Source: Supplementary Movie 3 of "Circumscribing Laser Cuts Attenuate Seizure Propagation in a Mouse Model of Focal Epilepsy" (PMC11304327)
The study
The authors use tightly focused infrared femtosecond laser pulses to make thin cuts below the surface of the living mouse cortex, through a craniotomy, around a site where iron chloride is injected to induce focal seizures. They test what the cuts do to seizures, tissue and behaviour.

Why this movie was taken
It illustrates one cut geometry, the widely spaced double cut: two concentric open cylinders, 1 mm (inner) and 1.6 mm (outer) in diameter, 300 µm spacing. Circles are cut every 10 µm from 550 to 70 µm below the surface; at each level the inner circle is completed, then the outer, before moving dorsally (up). It is two-photon imaging, shown in greyscale after a title card. The label is not stated for this movie; Movie 4 of the same set uses Texas Red dextran in blood vessels, so the same is likely here but unsure. Mouse genotype, frame timing and scale are not given.

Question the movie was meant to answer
What does the cortex look like at different depths as the two circles are cut, and where does the image change?

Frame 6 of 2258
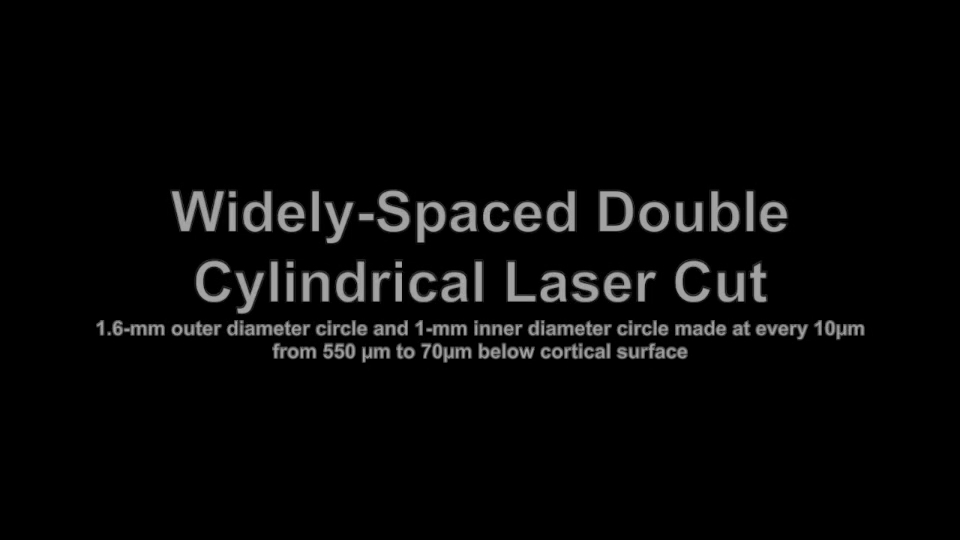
The system is living mouse neocortex, where excitatory neurons send axons vertically between layers and horizontally to neighbouring columns, while inhibitory interneurons normally restrain that lateral excitation. In this model, iron chloride creates a seizure focus, probably through iron-driven oxidative damage that leaves local circuits hyperexcitable. From other work, horizontal connections, notably in layers 2/3 to 5, help seizures spread. Surface vessels feed the tissue through penetrating arterioles, a capillary bed and ascending venules; if the label is Texas Red dextran, as in Movie 4, plasma will shine and cells will stay dark.

Femtosecond pulses ionise and disrupt tissue almost only at the focus, so a cut can sever neurites and capillaries at depth while largely sparing what lies above. The planned 550 to 70 µm range should reach roughly from layer 4 or upper layer 5 to the layer 1/2 border, sparing the pial surface and deeper output pathways. The two walls would enclose a core and a 300 µm ring of cortex. Working upward probably keeps fresh damage and gas bubbles out of the light path to deeper targets.

Only the title card stating this geometry is shown, so the state of the cortex, its vessels and any injury cannot yet be judged.

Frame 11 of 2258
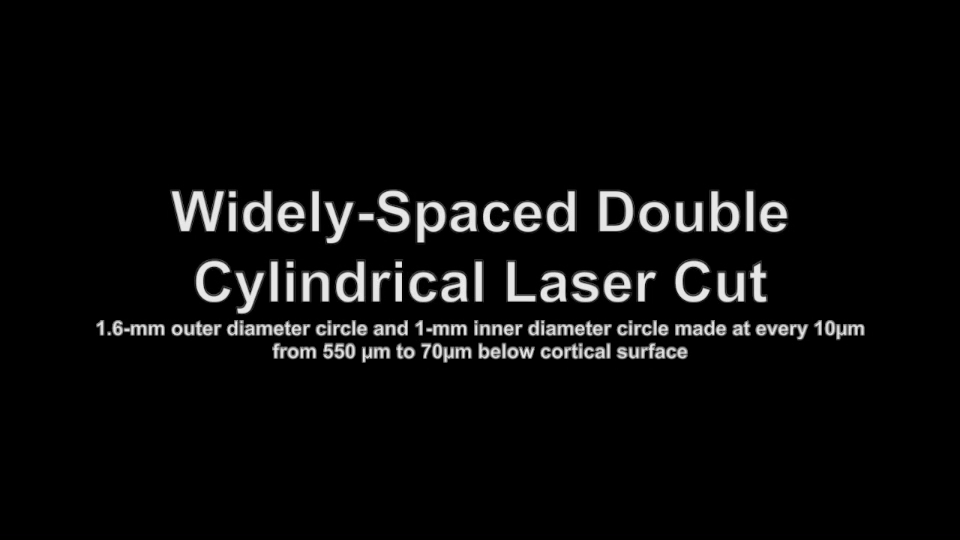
The cortex is still not in view, so nothing can be said about its neurons, vessels or any injury over this interval. Only the title card is fading in and is almost at full brightness, and that rise carries no fluorescence or tissue signal.

The stated geometry does set what the cortex should undergo: 10 µm steps from 550 to 70 µm make 49 levels, each with two circles. Neurites running sideways between core, ring and surrounding cortex would have to cross one or both walls, while many vertical fibres within each compartment could be spared. Whether the steps join into continuous walls probably depends on how far each pulse's damage extends vertically, which the tissue frames may only partly reveal.

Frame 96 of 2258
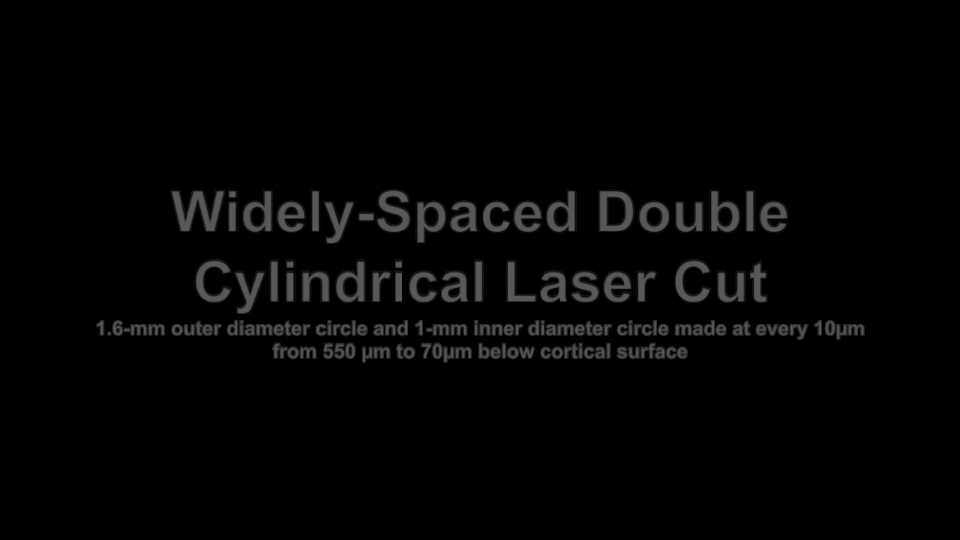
The cortex remains out of view, so its vessels, neurons and response to cutting are still unknown. The title card held steady and is now fading out, a fade that reports nothing about tissue.

If tissue at the deepest level comes next, the cortex there should be supplied mostly by fine capillaries and by penetrating vessels seen end-on. With a plasma dye, a severed capillary could leak dye into the surrounding neuropil, or clot and lose its moving blood cells. Severed neurites would stay invisible, so vessels would report the injury only indirectly. A bright spot at the laser focus would need care, because plasma light emitted during ablation, or lasting autofluorescence from damaged tissue, could mimic leaked dye.

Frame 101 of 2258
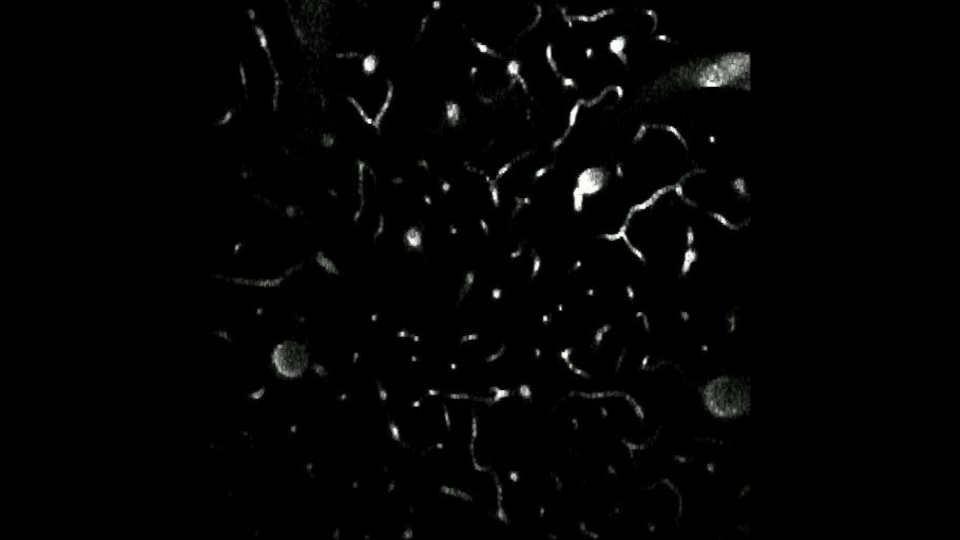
The cortex is now in view, and its blood supply is the only labelled system. Bright tubes and dots in dark tissue fit a plasma dye, probably Texas Red dextran, held inside vessels while neurons and glia stay unlabelled. Thin, winding capillaries branch at Y-shaped junctions, and the many short pieces and dots are capillaries passing through the optical plane. Larger round profiles are probably penetrating arterioles or ascending venules seen end-on; one bright profile has a short side branch, consistent with blood passing between a trunk and the capillary bed. Fine banding along some capillaries could reflect dark blood cells, but pixel sampling could look the same.

Most vessels have crisp borders, with no obvious dye spreading into the neuropil, so no cut or leak can be identified. The broad glow at one edge may be a larger oblique vessel, but its straight lower boundary suggests a scan effect, so I would not call it leakage.

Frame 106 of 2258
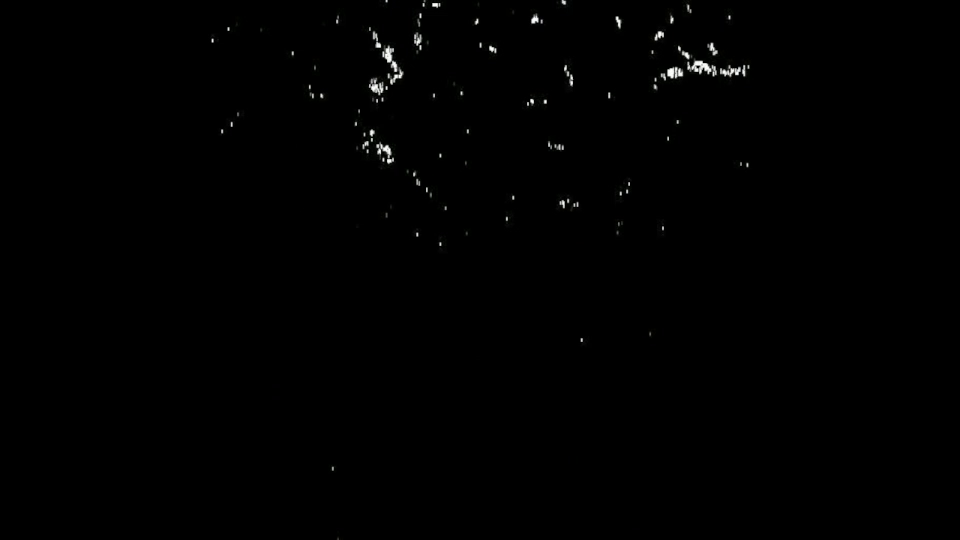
The cortex probably did not lose its blood supply here; the view more likely jumped to another plane or imaging setting. Within two frames the capillary network, the Y-junctions and the round trunks all vanish together and a different pattern replaces them, then holds unchanged. Clotting or rupture would have to strike every vessel at once, and should leave some recognisable remnants or spreading dye.

The remaining signal is broken into specks, some lining up as a bent segment and a branching streak that may be larger vessels carrying dye. Few fluorescence photons would return if this is deep cortex, where scattering weakens both excitation and collection, but reduced laser power or detector gain during cutting would look similar. The nearly empty lower half therefore cannot be read as unperfused tissue; uneven collection or an incomplete scan could explain it.

The specks trace neither planned circle, so no cut or bleeding can yet be identified.

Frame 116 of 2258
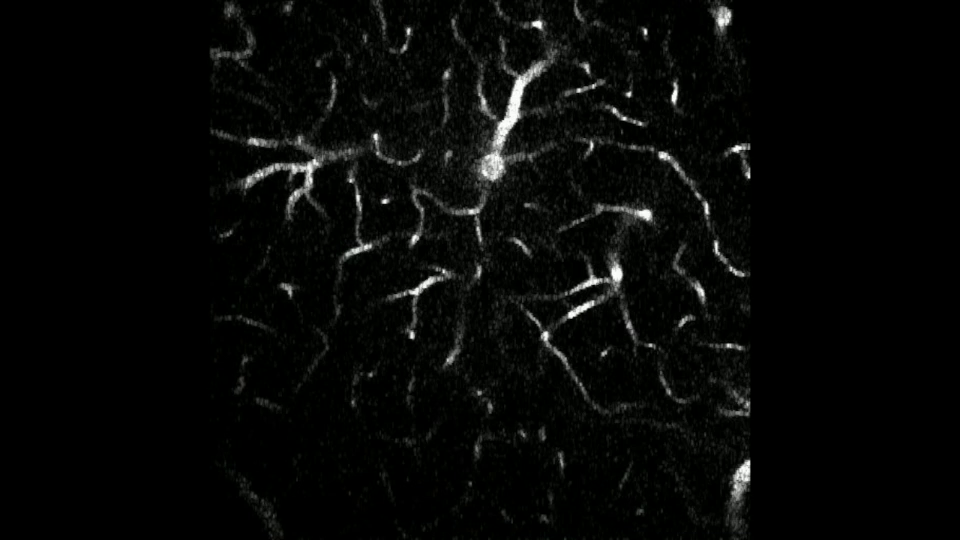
The cortex still has an intact, dye-filled blood supply in this plane, and nothing here shows a cut. Sparse specks first trace the thick vessel, its round end and neighbouring branches, then the same vessels appear as continuous tubes within five frames. Vessels could not refill in place so uniformly, so this is probably a gain in detected signal, which supports the earlier view that speckled frames are photon-poor rather than unperfused.

The thick vessel runs in the plane and meets a round profile, probably where a vertical trunk turns or gives off a branch; the faint halo is likely its out-of-focus part, not leakage. Thin capillaries link to this trunk, while elsewhere several branches converge on one junction. Either could be arteriolar supply or venous drainage, since flow direction cannot be read. The long curved vessel has kinks and a side twig, so it fits a capillary better than a laser-cut arc.

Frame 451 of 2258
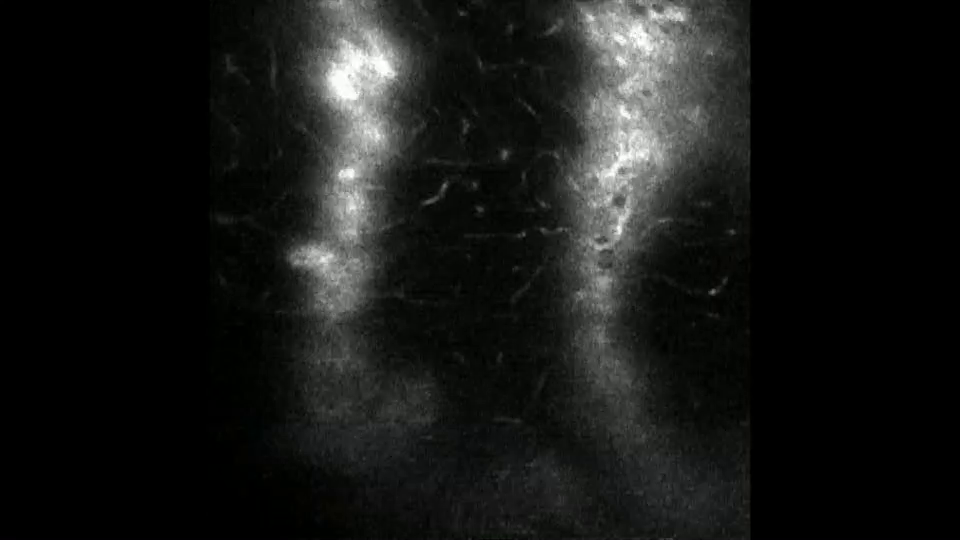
The laser has now opened microvessels along both planned circles, and plasma dye has probably leaked into the neuropil as two curved bands. The onset is visible. At frame 117 the thick vessel and its round trunk lie in intact tissue; when they return at frame 141, after the first pass around the inner circle, a broken streak of diffuse signal runs beside them. A second band lies outside the first by frame 165. By 177 to 181 the first is continuous, roughly 100 µm wide if the bands are 300 µm apart. That is far broader than a typical femtosecond cut, so the band probably shows dye spread rather than the cut itself.

The view circles with the cutting path and returns to the same core site about every 61 frames, probably once per level. There the trunk stays in place while other vessels change, as expected if the plane steps along a vertical vessel. Scanning while the sample moves gives the vessels their wavy shapes. The ring and core keep dye-filled capillaries, though flow is unproven.

A round dark gap about 50 µm across lies in the inner band at frame 181 and is gone by 241. It is too wide for a cell body, so gas or a torn space is likelier; the smaller holes at 451 remain ambiguous. Neurite severing is not visible.

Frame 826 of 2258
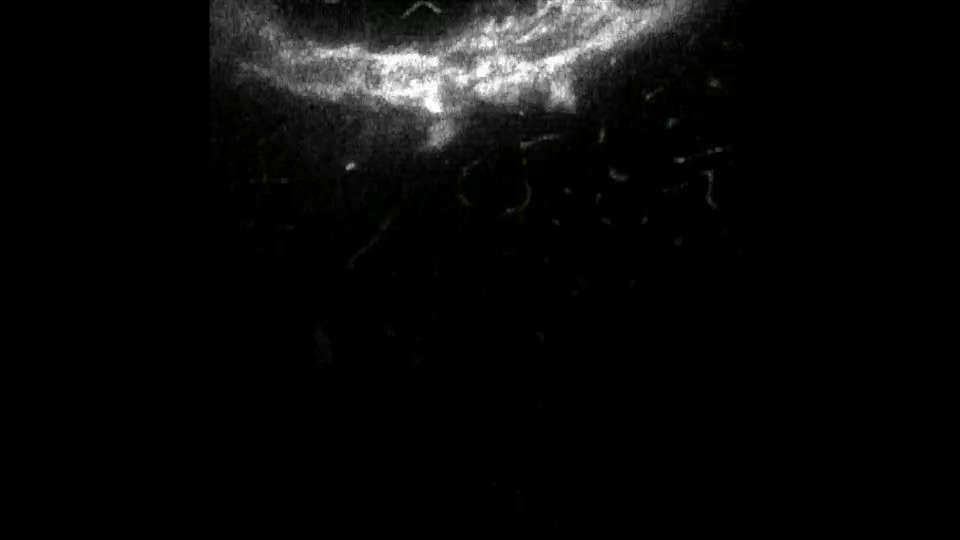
The laser keeps reopening microvessels around both circles, one circuit after another, and each fresh pass leaves the wall it has just cut full of dark holes. About six more circuits run in this interval. After the inner pass, when the same core trunk comes back into view, the inner wall is a honeycomb of bright-rimmed holes, many 20 to 60 µm long (frames 509, 693 and 817). By the next return, after the outer pass, that wall is mostly filled again with mottled dye (549, 729). At frame 785, late in the outer pass, the outer wall has the holes and the inner one few.

Holes that follow the cutting and then mostly vanish fit gas bubbles, or torn spaces that refill with plasma, better than cell bodies or lasting clot. Protein-coated laser bubbles in albumin solution lasted 26 s on average (PMC9643501), so such a turnover is plausible, but the movie's timing is unknown.

The trunk in the core stays put while its side branches come into the plane one after another, which suggests that the plane is climbing along a penetrating vessel. Capillaries beside the walls keep crisp, dye-filled outlines, which argues against general barrier failure, although flow remains unproven. In the current frame a short spur of dye leaves the wall, perhaps along a cut vessel or its perivascular space. Neurite severing remains unseen.

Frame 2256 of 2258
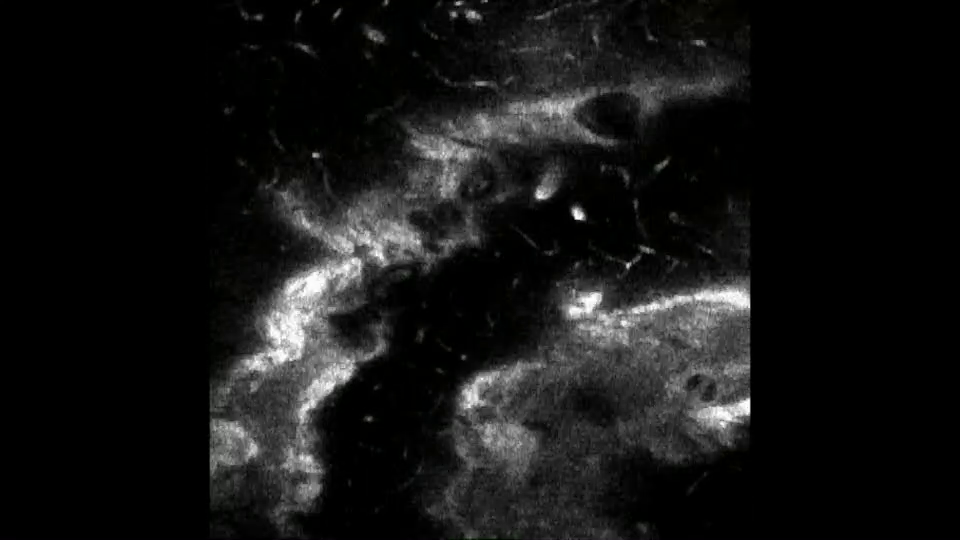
Over about 23 further circuits the walls keep leaking plasma, but the leak stays mostly local. At the core site that returns each circuit, the inner band varies between roughly 55 and 115 µm wide without steady growth, and the cortex deeper in the core stays dark with crisp capillaries. The plane changes each time, so this compares successive levels rather than one leak over time. The same penetrating trunk, now joined by a second, stays in place to frame 2209 while side branches come and go, which fits a plane rising through cortex whose vertical supply keeps its dye. Flow and neuronal health are unproven.

The walls still fill with holes after a pass and lose most of them before the next, although from about frame 1700 more remain between passes. In the final view, late in an outer pass, smooth voids up to about 60 µm lie along the ragged outer wall, favouring gas or torn spaces; trapped clot is possible.

The inner wall there carries a broad belt of dye that ends against dark core. Earlier views of this sector show similar belts, roughly 170 to 230 µm across, so it need not be a late spread. A lobe of haze also lies outside the outer wall near a large trunk in several mid-interval views (frames 841, 1025 and 1209), perhaps dye following perivascular space. Severed neurites remain unseen.

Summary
Mouse cortex is fed by penetrating vessels and capillaries, which a plasma dye (probably Texas Red dextran) appears to outline while neurons stay dark. Femtosecond pulses disrupt tissue at their focus. From other work, cutting horizontal axons between columns could limit seizure spread, but no axon or seizure activity is visible here.

After the title card, frames 101 to 117 show crisp vessels without a recognisable cut; the speckled view at frame 106 is probably photon-poor rather than unperfused. Leaked plasma first becomes clear at frame 141, when the vessel seen intact at 117 returns with a bright broken streak beside it, and two bands are present by frame 165. The view then follows the cutting path and returns to the same core site about every 61 frames, some 35 circuits in all. Each pass leaves dark holes in the wall just cut, most of which are gone or reduced before the next pass (frames 509, 549, 817 and 853). At the returning site the inner band varies between about 55 and 115 µm without steady widening, while vessels deeper in the core keep their dye. At frame 2256 the bands are ragged and voids lie along the outer one.

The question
The movie answers this largely. Before injury, the cortex shows dye-filled vessels in dark tissue (frames 101 and 117). The image changes along the two walls, where vessel-confined signal gives way to diffuse leakage between about frames 129 and 141 for the inner circle, with a second, outer band by 165. Holes then mark the wall just cut. Much of the ring and core keeps crisp vessels, so visible injury is largely local, though wider than a thin cut should be.

Depth is not displayed, but it can be followed in part. At the returning site a penetrating trunk stays in place while its branches change from circuit to circuit, as expected for a plane climbing through the cortex. If each circuit is one 10 µm level, 35 circuits fall short of the planned 49, so the movie may end near 200 µm rather than 70 µm; this is an inference. Because every return is probably a new level, the movie compares depths and cannot show how one leak grows.

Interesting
1. Leakage stays narrow although many vessels must be cut. In other work, plasma from one ruptured arteriole spread about five times farther than its 100 µm red-cell core, and clotting limited bleeding (PMC3197572). Here mostly capillaries may be cut, or the dye may have had too little time to spread. Confidence is moderate that it is local, low for the cause. Repeated imaging at one depth after cutting would test it.

2. The dark holes are probably gas or torn spaces that refill with plasma, because they follow the cutting and then mostly vanish. Confidence is moderate to high that they are not cell bodies or lasting clot; the voids that persist late are less certain. Imaging one fixed plane while it is cut would time their loss, and platelet labelling would separate clot.

3. Capillaries and trunks between and inside the leaking walls stay dye-filled, so vertical vessels may still supply this tissue. Confidence is high for retained dye but low for flow. After a single arteriole rupture, nearly all nearby capillaries kept flowing, about 20% slower (PMC3197572). Line scans of moving red cells before and after cutting, followed by hypoxia and neuronal markers, would show whether the ring stays perfused and healthy.

